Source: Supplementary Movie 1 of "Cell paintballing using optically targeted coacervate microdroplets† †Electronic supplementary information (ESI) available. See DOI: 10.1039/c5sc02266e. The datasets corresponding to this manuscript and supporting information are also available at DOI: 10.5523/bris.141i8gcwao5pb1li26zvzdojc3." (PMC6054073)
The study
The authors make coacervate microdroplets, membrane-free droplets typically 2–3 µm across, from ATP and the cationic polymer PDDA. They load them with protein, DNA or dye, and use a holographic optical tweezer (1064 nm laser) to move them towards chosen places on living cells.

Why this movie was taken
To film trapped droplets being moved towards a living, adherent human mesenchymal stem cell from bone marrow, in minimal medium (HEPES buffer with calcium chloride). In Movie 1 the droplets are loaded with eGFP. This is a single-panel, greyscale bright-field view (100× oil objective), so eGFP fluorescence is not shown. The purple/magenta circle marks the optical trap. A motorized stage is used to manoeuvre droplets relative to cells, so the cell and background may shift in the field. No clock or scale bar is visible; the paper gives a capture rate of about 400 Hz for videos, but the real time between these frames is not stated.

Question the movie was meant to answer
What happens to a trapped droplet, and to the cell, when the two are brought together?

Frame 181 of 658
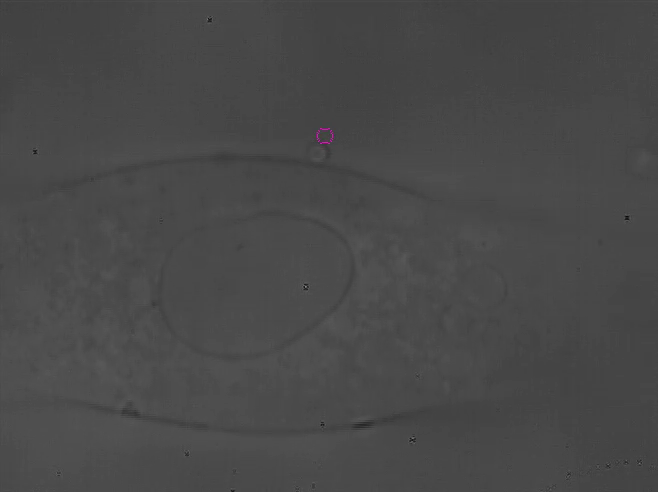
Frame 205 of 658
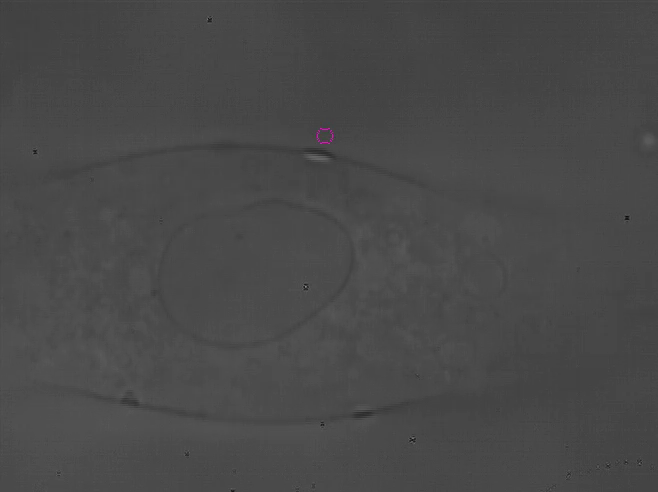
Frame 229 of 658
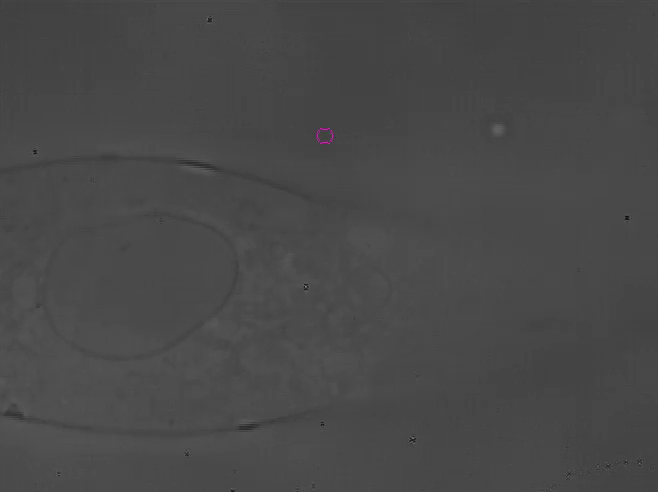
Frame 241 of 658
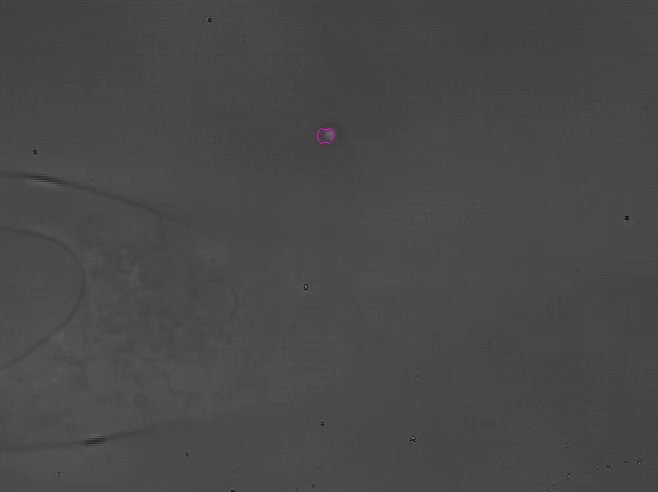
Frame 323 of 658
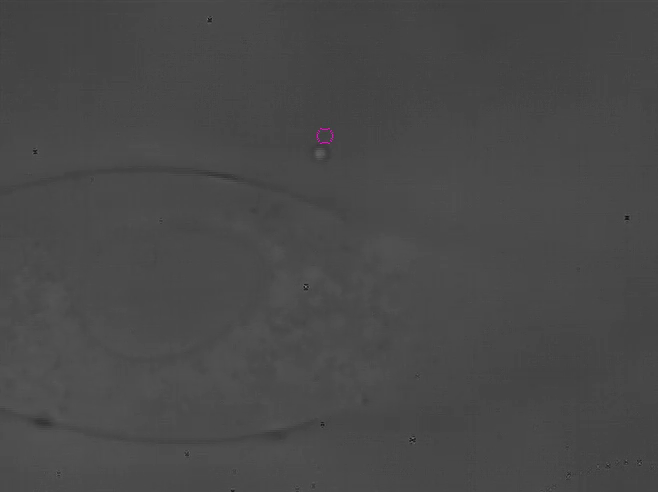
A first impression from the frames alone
Delay, then sudden wetting, with a much shorter delay on existing film. Seen: all three droplets stay round while overlapping the margin or film, then flatten within a few frames. The earlier notes put the delay at about 20-25 frames for the two cell contacts and about 5 for the contact on film. Established: two liquids must drain the water between them before they join, and stromal cells carry a hydrated sugar coat. Inference: the cell coat acts as a timed barrier, and the first droplet's material removes or bridges it, so an earlier droplet primes the site for later ones. Only three contacts exist, and pressing speed and height were not controlled.

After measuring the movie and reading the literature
Droplet sits round, then suddenly flattens onto cell
In one movie, three of three polymer droplets pushed against a stem cell stayed round and then flattened suddenly, but the claim that a coated spot shortens the wait rests on one coated contact and, once real pushing is measured, one of the two bare contacts was nearly as quick.

The decisive test of priming cannot be run here: no matched pushing speed or height, no coat removal, and only one contact on a film. One of the two bare contacts also goes against my own reading.

What is seen, in three of three contacts on one cell: a trapped coacervate droplet stays round at the margin and then flattens into a lens within two to four frames, at 201-203, 431-433 and 533-537. The second landed 58-61 px from the first film, outside visible material; the third landed on the second's film.

The claim is that bare contacts wait 20-25 frames and the coated one 5, because earlier material removes a barrier. A fixed trap offers a check: a pressed droplet is displaced from rest. Fast stage motion without contact gave no displacement (frames 517-523). For the first droplet the stage stood still from 183 to 195 with no measurable displacement. It moved at 195-197, the droplet shifted 3.5-4.6 px, and it flattened about 6 frames later. Its wait was largely a pause. The third flattened about 4 frames after displacement began. The two differ by one sampling step.

The second droplet does not fit so neatly. It was displaced about 6 px for over 16 frames and took 28-30 frames in all. However, the margin line crossed its centre, suggesting different heights, and a focus or height change at 425-427 came 6 frames before flattening. Whether it slid along a sloping side or was held off by a coat is untested.

Other evidence against me: the film contact is shortest in four of five definitions of contact and tied in the fifth, and optical thresholds looser than tangency give the first droplet 20-24 frames. Its position noise (SD 1.7 px) could hide a light touch. I therefore put the handling explanation at 60%.

Neither other movie has a controlled second contact on film (0 of 2).

The source's Fig. 3 already prints a droplet round while overlapping at 6 s and flattening at 8 s. Fig. 4 and ESI Fig. 8 show end states only. The authors credit attraction to membrane proteoglycans and report no delays or priming. Waiting before coalescence is known, as is coacervate wetting of liposomes.

Conclusion: sudden flattening is confirmed, 3 of 3; the shortened delay rests on 1 film contact against 2 unequal bare ones and is not supported as a coat effect. Priming remains possible, about 10%.

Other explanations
1. Cell sugar coat as timed barrier, removed or bridged by the first droplet (first reader): about 10%. For: contact 2 resisted the push; film contact shortest in 4 of 5 definitions; hMSCs carry a hyaluronan coat (PMC7312511). Against: contact 1 on bare membrane took about 6 frames from pushing; 1 film contact; no coat was imaged or removed. 
2. Droplet merges faster with its own material, with no coat removal: about 15%. For: delayed coalescence by film drainage is known. Against: same single film contact and same confounds; ESI Fig. 2 says resuspended droplets are more stable against coalescing with each other and with glass, which would predict slower, not faster, droplet-droplet merging. 
3. Smaller droplet drains faster: about 10% as main cause. For: ring 7.5 px against 10.5 and 8.5. Against: the largest droplet (contact 1) was quick once pushed, and the middle one slowest. 
4. Codec or focus artefact alone: about 5%. For: refresh frames at 197 and 427 close to events. Against: flattening persists and moves with the cell in 3 of 3.

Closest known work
Nearest: PMC6054073, the source (opened): same system; prints round overlap then flattening; no delays or priming. PMC9354246 (opened, passages): coacervate contacts liposome at 5 s, wets, is engulfed by 15 s, repeated for later droplets; no cell coat, no coated-versus-bare timing. PMC11140758 (opened, passages): drops wait at an interface before coalescing, with widely spread waiting times set by drainage, interface mobility and charge; not cells or coacervates. PMC7312511 (opened, passages): hMSC hyaluronan coat and cell adhesion with hyaluronidase controls; no droplets. PMC11053090 (opened, passages): condensate surface charge bears on stability against coalescence; no cells. PMC12196108 (search abstract only): minimum cell-cell contact time by optical tweezers. Left as new: only the untested idea that a first droplet shortens the wait for a later one at the same spot (1 event); no paper on it in eight searches.

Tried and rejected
Droplet displacement as push gauge: clear at contacts 2 and (small) 3, noisy at contact 1; drag control passed at 517-523. Optical tangency as sole start: rejected, contact 1 moves from 4 to 20 frames for a 15% change in threshold. Was contact 2 already on film? Rejected: 58-61 px from film 1, though an invisible thin layer cannot be ruled out. Splice at 425-427: interior match 0.74 and changed focus, but droplet and cell continue; a height change cannot be told from dropped frames. Movies 2 and 3 for delays: rejected, no force gauge and focus changes. Real time units: no clock.

